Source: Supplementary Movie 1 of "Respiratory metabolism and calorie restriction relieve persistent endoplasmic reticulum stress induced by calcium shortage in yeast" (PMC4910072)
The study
The authors grow Saccharomyces cerevisiae in synthetic glucose medium with or without calcium, and examine growth, metabolism, oxidative stress, protein folding stress and viability.

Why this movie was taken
It follows a population of living cells by time-lapse after a shift to calcium-depleted medium with 2% glucose. Cells grown in normal medium were fixed in place on a concanavalin A-coated glass-bottom dish, loaded for 1 h with DCFDA (called CDCFDA in places in the methods), washed, and covered with calcium-depleted medium containing propidium iodide (PI). Green: DCFDA, which becomes fluorescent when oxidised by reactive oxygen species (ROS). Red: PI, which enters cells whose plasma membrane has lost integrity and marks dead cells. Single panel, two merged fluorescence channels, 100x objective, 30 °C. Images were taken every 15 min for about 10 h, with the shift at time 0; no clock or scale bar is visible in the first and last frames, and the exact time of each movie frame is unsure. The strain is not stated for this experiment. The authors note that cells may move, divide, or detach and float during filming.

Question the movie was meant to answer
How do the ROS (green) and cell death (red) signals change over time in cells shifted to calcium-depleted medium, and how do the two relate in time?

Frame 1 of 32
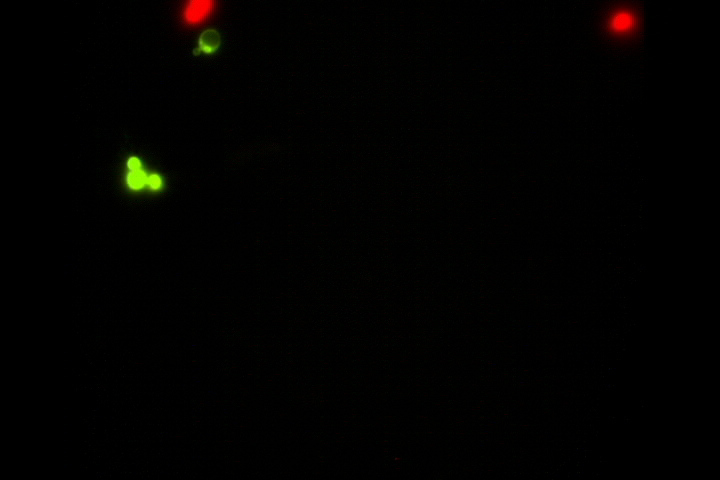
Budding yeast normally hold cytosolic calcium very low. Calcium enters through plasma-membrane channels such as Cch1/Mid1, Pmc1 and Vcx1 store it in the vacuole, and Pmr1 supplies the Golgi and ER, where it supports protein folding and secretion. The experiment removes the outside supply while glucose remains plentiful, and asks whether cells that must live on stored calcium accumulate ROS, lose membrane integrity, or both, and in what order.

At the start, a few cells already stand out from a population that is probably mostly low in ROS, intact and therefore invisible here. A large cell with two smaller attached bodies, probably a mother with a bud and an unseparated daughter, gives a strong, saturated DCFDA signal. A second cell carries a small bud and has weaker DCFDA in a peripheral rim around a dark interior, as expected if the dye sits in cytoplasm pushed aside by a large vacuole. Two other cells, or small clumps, are filled with PI, so their membranes have already failed.

Because these signals are present near time 0, they more likely reflect earlier damage, handling or uneven dye loading than calcium shortage. They set the baseline: oxidation and death are rare and, so far, mostly in separate cells.

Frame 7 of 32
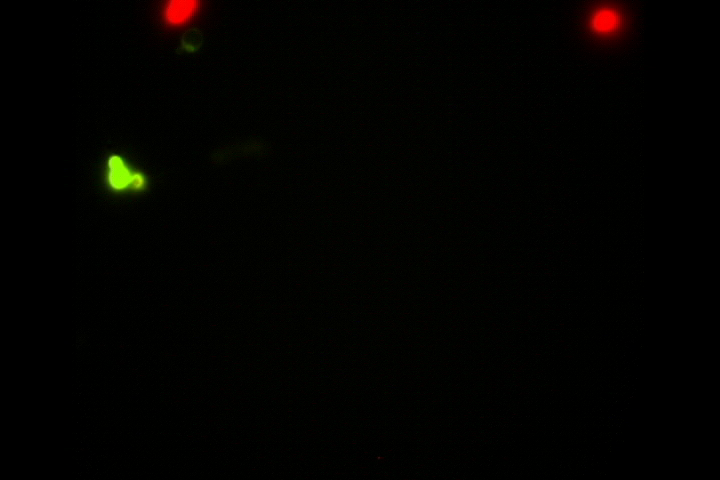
One and a half to two hours into calcium depletion, the cells show no wave of oxidation or death. No further cell fills with PI. The two already dead cells stay filled, and the isolated one's stained area grows by about half as PI probably keeps binding its nucleic acids.

The vacuolated budded cell brightens in DCFDA over the first interval and then fades to about a quarter of its starting signal, without gaining visible PI, and its bud does not clearly enlarge. Because oxidised dye does not readily revert, this fading probably reflects export, leakage or bleaching rather than falling ROS.

In the saturated trio, the mother and one attached body stay intensely oxidised, and the notch between them fills in early, probably by spreading glare. The other attached body loses DCFDA from its centre while its PI signal, beyond what DCFDA spills into that channel, climbs steadily and about doubles; the mother beside it shows no such gain. PI is therefore probably seeping into this oxidised cell from the start, far more slowly than in an abrupt lysis.

Nearby, a faint elongated signal slowly strengthens, perhaps a row of out-of-focus cells beginning to oxidise dye.

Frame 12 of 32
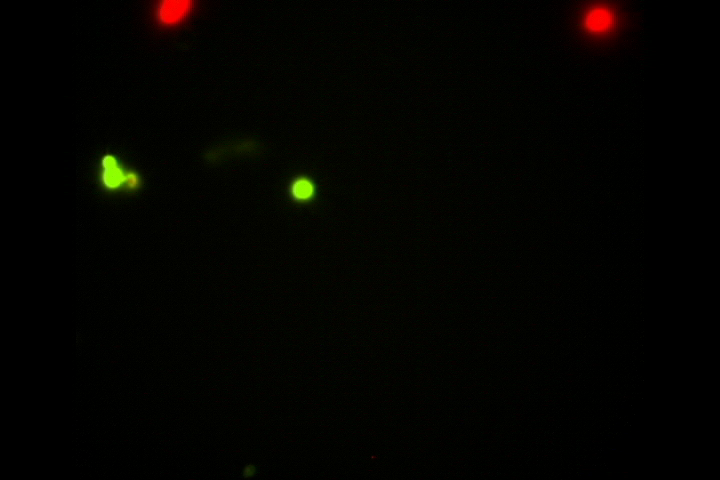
Around three hours into calcium depletion, one cell undergoes a sudden oxidative burst, the first clear new ROS event. It first appears as a faint trace, then as a weak crescent around a darker interior, and within one further interval its core saturates with DCFDA. Because the weak signal was already in the same place, this is more likely oxidation of dye the cell had retained than a bright cell drifting in. Mitochondrial ROS or ER oxidative folding under low calcium could drive it, but one cell cannot show that. Its signal in the PI channel is no more than DCFDA spillover, so its membrane still excludes PI.

In the trio, the dimmer attached body continues to lose DCFDA while its PI signal keeps climbing at a steady pace, as expected for slow PI entry after oxidation. The vacuolated cell fades almost completely without PI, so losing DCFDA need not mean dying.

The elongated signal, though still faint, about doubles, so dye is probably being oxidised there too, and a faint, mixed-signal cell appears at the edge. No new cell fills with PI, so death remains rare.

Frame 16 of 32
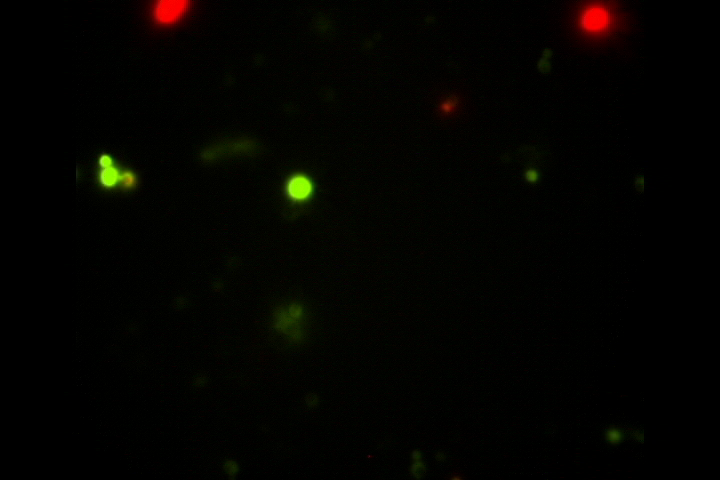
Three to five hours into calcium depletion, weak DCFDA signal spreads from rare cells to many, including budded cells and a cluster. The rise is steepest over the last two intervals. Part of it may be moderate ROS oxidising retained dye, but several faint cells appear, vanish or shift between time points, so detached or newly budded cells settling into focus probably contribute. The cluster sharpens where it was barely visible one interval before, which fits either cause.

A new PI-positive cell also emerges, from a bare trace to a small bright spot, probably nucleic acid staining as its membrane fails. It shows no strong DCFDA beforehand, so a visible burst need not precede death, though it may have leaked its dye. Conversely, the burst cell stays saturated without obvious PI.

In the trio, the dim body's PI signal continues its gradual rise, supporting slow membrane failure after oxidation. Its two brighter partners now begin to lose DCFDA as well, which reopens the notch between them, so the earlier filling was probably glare rather than growth.

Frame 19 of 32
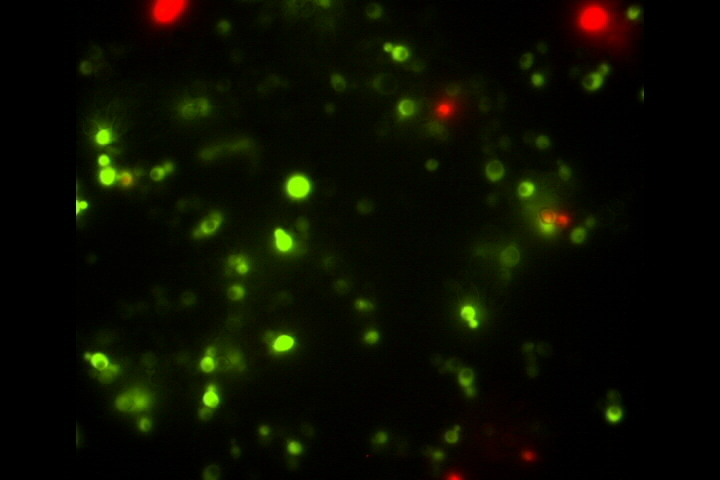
Roughly four and a half to six hours into calcium depletion, ROS production probably becomes widespread. DCFDA signal is moderate in a few cells at first, then climbs steeply over the last two intervals: strongly DCFDA-positive bodies go from about five to nearly thirty, many with buds. Several mother-bud pairs brighten in place from the penultimate time point, and one goes from a bright rim to saturation, which favours oxidation of retained dye. The faint elongated signal rises by only about a third, so a general gain change is unlikely. Many cells still appear or shift, and the earlier cluster disperses, so settling cells inflate the count. Dark vacuoles inside bright rims show cytoplasmic signal in cells that still exclude PI.

Bright DCFDA can also be brief. A vacuolated cell saturates in one interval, and in the next only a dim ring of similar size, without PI, occupies its place; it either lost its dye rapidly or detached from above a dimmer cell.

Death rises far less. The earlier PI spot strengthens, two adjoining cells become PI-positive beside a DCFDA-bright neighbour, and one or two more appear low in the field. The population's ROS rise thus outpaces membrane failure, although the first burst cell still shows no obvious PI. Falling calcium stores may be straining ER folding and mitochondria, but these dyes cannot identify the source.

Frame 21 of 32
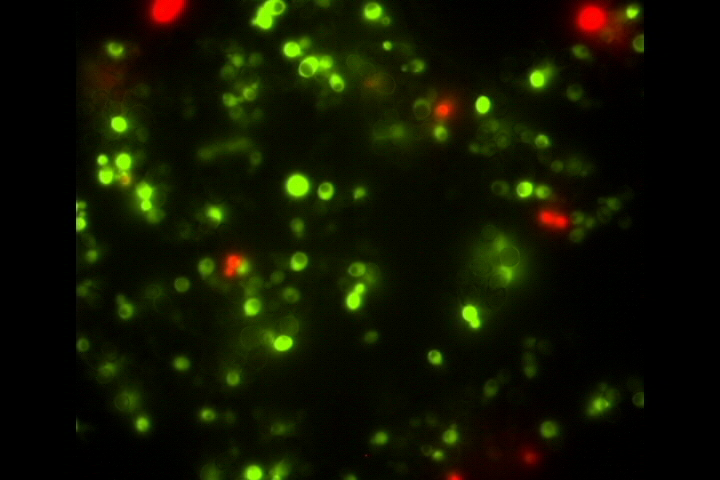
Oxidation is still rising in the population, and membrane failure is now beginning to follow it in a minority. Some anchored cells, including a mother-bud pair, brighten further in DCFDA without moving, while the elongated signal holds steady, so these cells are probably still oxidising retained dye. The crowd as a whole is a poor count of ROS-positive cells: the saturated pear-shaped budded cell gains a bright vacuolated neighbour, then vanishes within one interval, presumably detaching, while a similar vacuolated cell remains, slightly shifted and dimmer, and new bright cells arrive elsewhere.

The clearest deaths are in a small group with modest DCFDA. One member becomes PI-positive in one interval and an adjoining body follows in the next, while a DCFDA-positive neighbour still excludes PI. This fits ROS preceding lysis, though PI-filled cells drifting in is possible. The earlier adjoining pair fills strongly with PI, and its DCFDA-bright neighbour disappears, by dye leakage or detachment.

Several long-saturated cells still show no obvious PI, so intense oxidation does not quickly or inevitably kill.

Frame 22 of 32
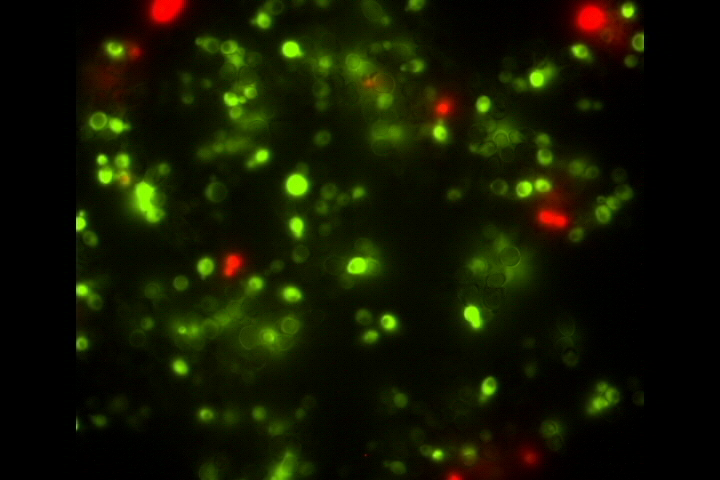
Oxidation continues cell by cell, while membrane failure adds at most one or two cells. At least eight cells that stay in place, some with a bud, go from weak or moderate DCFDA signal to bright or saturated within one interval; because other anchored cells do not change, a gain change is unlikely and the rise most likely reflects ROS oxidising retained dye. Other saturated cells, including a mother-bud pair, vanish as dim newcomers and hazy clumps appear, so cell turnover still distorts any count.

PI newly marks a faint body beside a DCFDA-positive cell, and an earlier weak PI signal sharpens; drift or refocusing could explain either. The recently dead pair remains PI-filled, but its DCFDA-positive neighbour disappears without turning PI-positive, so it probably detached. The large, long-saturated round cell still shows no obvious PI, again suggesting that many cells tolerate strong oxidation for some time. The elongated signal now resolves into separate blobs, supporting a row of out-of-focus cells.

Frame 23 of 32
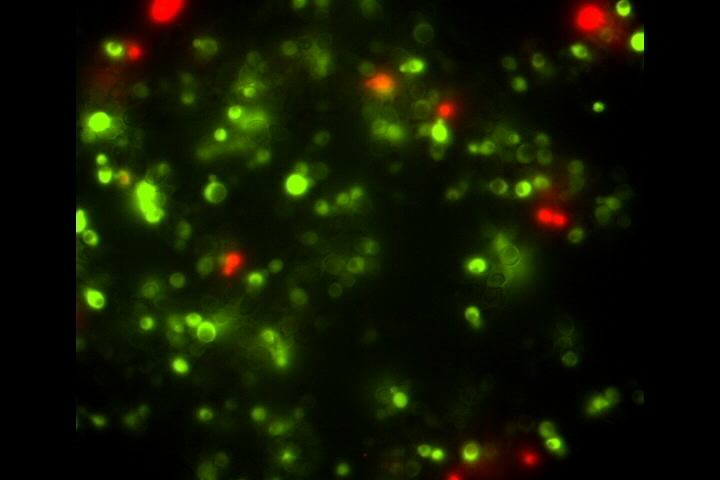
Oxidation keeps spreading through individual cells, and membrane failure advances in at least two bodies. A budded cell with a large vacuole goes in place from a faint outline to a bright DCFDA crescent, its cytoplasm pressed around the dark vacuole, with no PI. A ring-like cell's position is now filled by a saturated cell, probably a burst, though its budded neighbour is gone and replacement is possible.

The clearest new death is in the upper middle, where last interval's small PI trace enlarges into a strong patch mixed with DCFDA, over a body that had been only a faint ring. PI entering a cell that still holds oxidised dye fits ROS preceding lysis, although overlapping cells could look alike. At upper left, the faint body first marked last interval fills further with PI in the same place, favouring progressive PI entry over drift, while its DCFDA-bright neighbour stays PI-free. The trio's mixed-signal body hardly changes, so PI entry may sometimes be slow.

Elsewhere, a DCFDA-positive cell beside a dead pair dims in place without PI, probably through dye loss or refocusing. Many bright cells vanish, so their fate is unknown. The large round cell stays saturated without obvious PI.

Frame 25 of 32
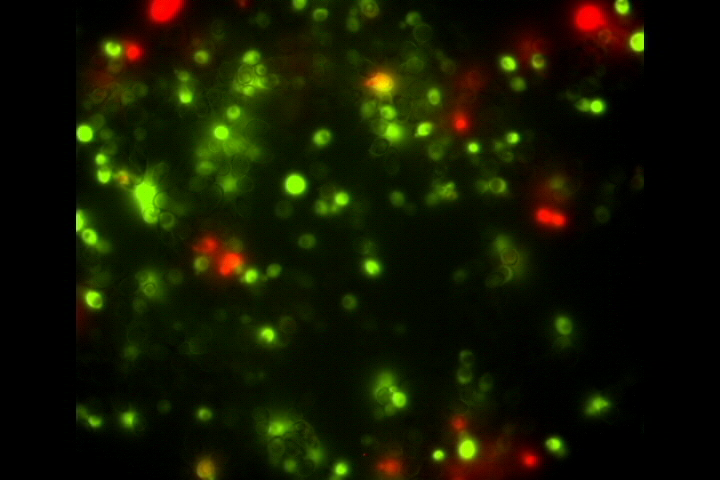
Membrane failure is accelerating while oxidation reaches its greatest extent so far, probably six to eight hours into calcium depletion. Strongly DCFDA-positive bodies rise to about sixty and then fall back to about fifty, still several times more than the PI-filled ones. Near the lower edge, a faint reddish body fills with PI stepwise in place, and a second body goes from weak mixed signal to clear PI plus DCFDA. A small cell with a DCFDA rim is replaced within one interval by a PI-positive spot, the order expected if ROS precedes lysis, though a swap is possible. The hazy PI patch beside an already dead pair could have drifted in from out of focus, and the first cell to die after the start shifts by about a cell width as its DCFDA-positive neighbours leave, so dead cells move too.

Oxidation also continues: a vacuolated cell saturates with DCFDA within one interval, and two others brighten in place without visible PI. The mixed body in the upper middle gains DCFDA while keeping PI, through continued dye oxidation or an overlapping cell.

The large round cell stays saturated without obvious PI, while a bright lower-left group vanishes and probably detached, so some fates go uncounted.

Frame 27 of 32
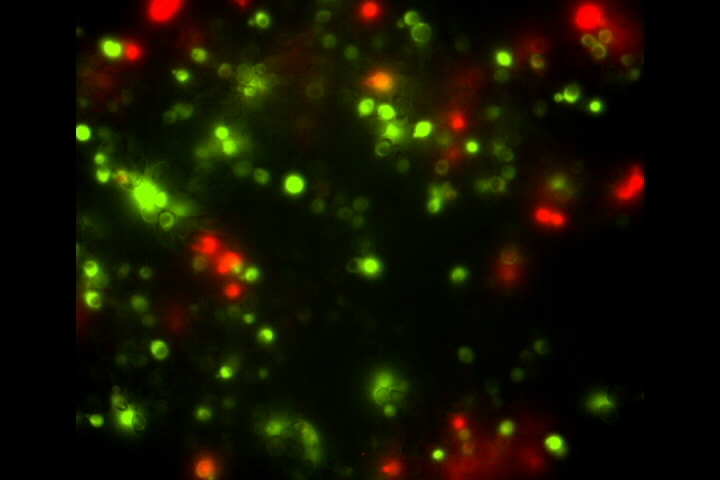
Membrane failure is now overtaking cells that had already oxidised dye. The clearest case is at the upper margin: a DCFDA-positive ring with a reddish tint turns mostly PI-positive within one interval and fills with PI in the next, losing its DCFDA. A faint mixed ring below the dead pair also becomes a compact PI-filled cell in one interval. The mixed bodies in the upper middle and at the lower edge shift toward PI as DCFDA falls, probably because oxidised dye leaks through the failed membrane; the upper one's earlier DCFDA gain was therefore transient.

Oxidation still recruits cells: one right of centre rises stepwise in place from faint to bright, and several in the upper-middle group brighten, all without obvious PI. The large round cell also remains PI-negative, but its saturated core is shrinking, so it too is slowly losing oxidised dye; strong oxidation and death are still separable.

The PI-filled pair at the right edge and the hazy PI patch beneath a ringed cell may be new deaths or cells drifting in. The vacuolated cell near the lower edge that had saturated fades in place over both intervals to a faint ring, with no PI beyond the surrounding haze, so a cell can lose most of its DCFDA without visibly lysing.

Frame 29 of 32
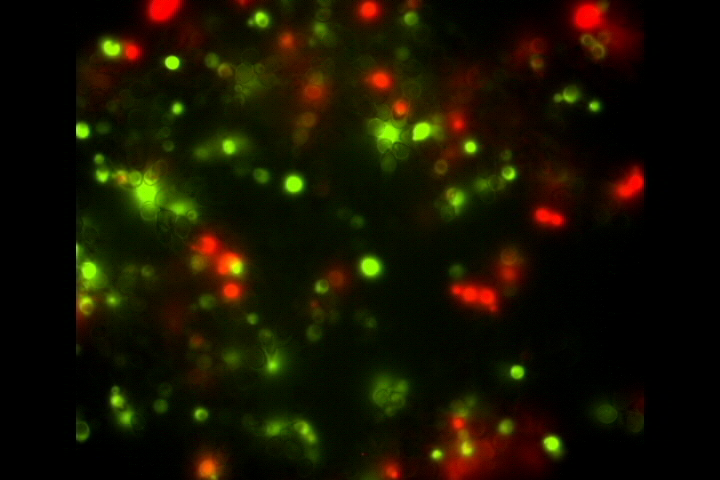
Membrane failure continues to spread, and some deaths leave almost no oxidised dye behind. The mixed body in the upper middle finishes its conversion, losing its remaining DCFDA within one interval while PI stays strong, as expected if dye leaks from a cell that can no longer hold it. Beside the bright group just below, a faint reddish ring appears and fills with PI in the next interval; a pale ring further left does the same more diffusely.

The largest PI gain is a row of attached cells right of centre, absent one interval, dim the next and then saturated. They showed no DCFDA burst beforehand, so they either died without visible oxidation or settled as an already dead clump; their simultaneous appearance makes settling plausible. The DCFDA-positive cell above them dims without PI.

Oxidation still recruits cells: one near the lower right brightens stepwise in place, another right of centre becomes a bright crescent around its probable vacuole, and a round cell near the centre becomes fully saturated with no PI. The first burst cell, still PI-negative, continues to lose DCFDA around a saturated core, so ROS signal alone does not predict time of death.

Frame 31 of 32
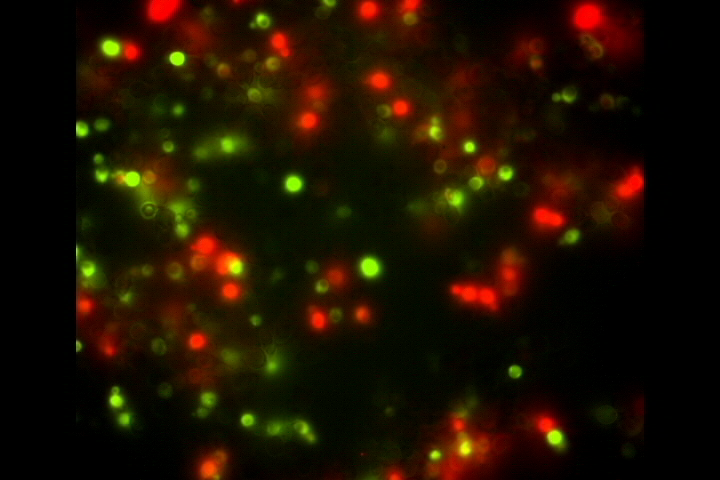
Near the end of the recording, membrane failure is the dominant new event, and it strikes several separate cells at once. In the upper middle, a faint mixed-signal body fills with PI stepwise in place, as does a weakly reddish cell at lower left. At the left margin, a DCFDA-positive ring loses its DCFDA as PI rises, consistent with oxidation before lysis. Two bodies near the centre go from weak mixed signals to PI-filled without any strong DCFDA burst, so modest oxidation can also precede death, or leakage kept their dye low.

The DCFDA-bright upper-middle group largely disappears within one interval, and a paler cluster below fades over two. Neither is replaced by matching PI, so detachment is likelier than death or recovery.

Oxidation still recruits cells: one in the left chain brightens stepwise to saturation. The first burst cell keeps a smaller saturated core, and the newer round cell near the centre stays saturated; neither shows obvious PI. The population's ROS rise therefore largely precedes its wave of death, but the delay varies greatly between cells.

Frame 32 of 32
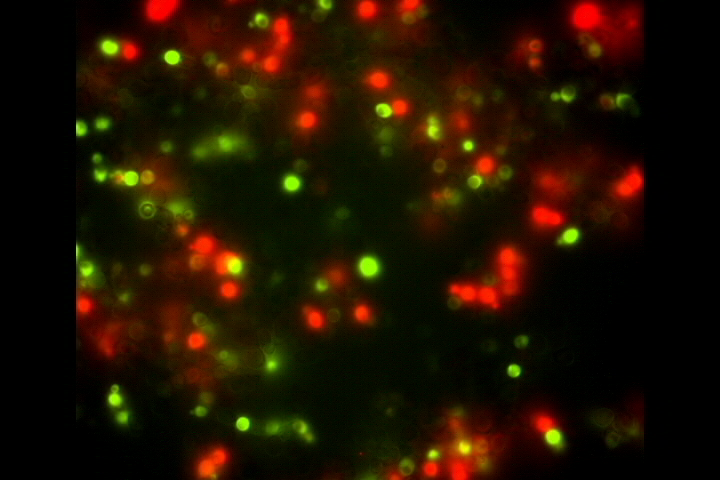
Membrane failure is still spreading as the recording ends, often in bodies already carrying some oxidised dye. Right of centre, a reddish ring fills with PI in place. The mixed top body of the column beside the dead row does the same, making local death there likelier than settling of an already dead clump. At upper left, a faint mixed ring becomes PI-filled, and at mid-left a DCFDA-positive cell is replaced by a PI-positive body, consistent with lysis after oxidation unless cells swapped.

Oxidation has not stopped either: a faint ring beside a PI-filled cell turns bright within one interval, and a budded cell near the dead pair saturates, both without obvious PI. Two other DCFDA-bright cells dim without filling with PI, probably through dye loss or refocusing.

The first burst cell ends PI-negative, with a saturated core only about a third of its largest area, so it has lost much of its oxidised dye without visibly lysing. Overall, ROS rises before most death, but with no calcium-replete control in this movie, calcium loss cannot be separated from effects of dye, light or confinement.

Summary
Yeast cut off from external calcium probably draw on vacuolar stores. In other work, Pmr1 feeds the secretory pathway, and losing it halves ER calcium [PMC4696657]; ER and mitochondrial stress can then raise ROS. At the start, only a few cells were DCFDA-bright or PI-filled, probably from earlier damage. Little changed for about 3 h, when one round cell oxidised its dye abruptly. Weak DCFDA signal spread through many cells at about 3–5 h and rose steeply at about 4.5–6 h, often in cytoplasm pressed around a dark vacuole. It was most extensive at frame 24, about 6–7.5 h. PI entry stayed rare until then, multiplied, and dominated new events by the end. DCFDA-bright area then fell by more than half, through death, dye loss or detachment, yet some cells were still brightening. Times are approximate: 32 frames at 15 min span 7.75 h, and the later limits assume they were stretched over 10 h. Probably retained dye was oxidised as stores ran down, but the movie measures neither calcium nor the ROS source.

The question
Partly answered. The population's ROS signal rises first and its main wave of membrane failure follows. DCFDA-bright area reaches half its maximum near frame 20 and PI-positive area half its final value near frame 30, a lag of about 2.5–3 h; PI was still rising at the end, so this is a lower bound. Frame 16 shows weak, scattered DCFDA and little PI, frame 22 widespread DCFDA with few PI-filled cells, and frames 27 and 32 increasing PI. Some single cells gained PI as DCFDA fell (frames 25–32), supporting that order. The coupling is loose: some cells became PI-positive without a visible burst, some lost DCFDA without PI, and the early-burst cell stayed PI-negative to the end. Cell turnover, dye leakage (known for DCF in other cells [PMC8147027]) and an unseen unstained population prevent reliable counts. Without a calcium-replete control, neither causation nor dependence on calcium is shown.

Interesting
First, the round cell that burst at about 3 h excluded PI for at least five hours, while its saturated core shrank to about a third of its largest area. Intense oxidation may be survivable, with dye exported or bleached, or the cell may be metabolically dead with an intact membrane. The persistence is clear, the meaning uncertain. Sorting DCFDA-bright, PI-negative cells and testing colony formation after calcium return would separate these.

Second, one body attached to the early oxidised trio gained PI slowly from the first frames, levelled off at about 4–5 h and kept a mixed signal to the end, while its partners gradually dimmed in DCFDA. Its membrane may leak slowly or reseal, and the attached cells may differ in fate by age. Confidence is moderate. Bud-scar staining, with pulses of a second impermeant dye, would test both.

Third, PI-filled cells often adjoin each other, as in the row and column right of centre. Shared lineage, local stress or settling of dead clumps could explain this. Confidence is low. Microfluidic trapping with brightfield lineage tracking, in matched media with and without calcium, would test it.

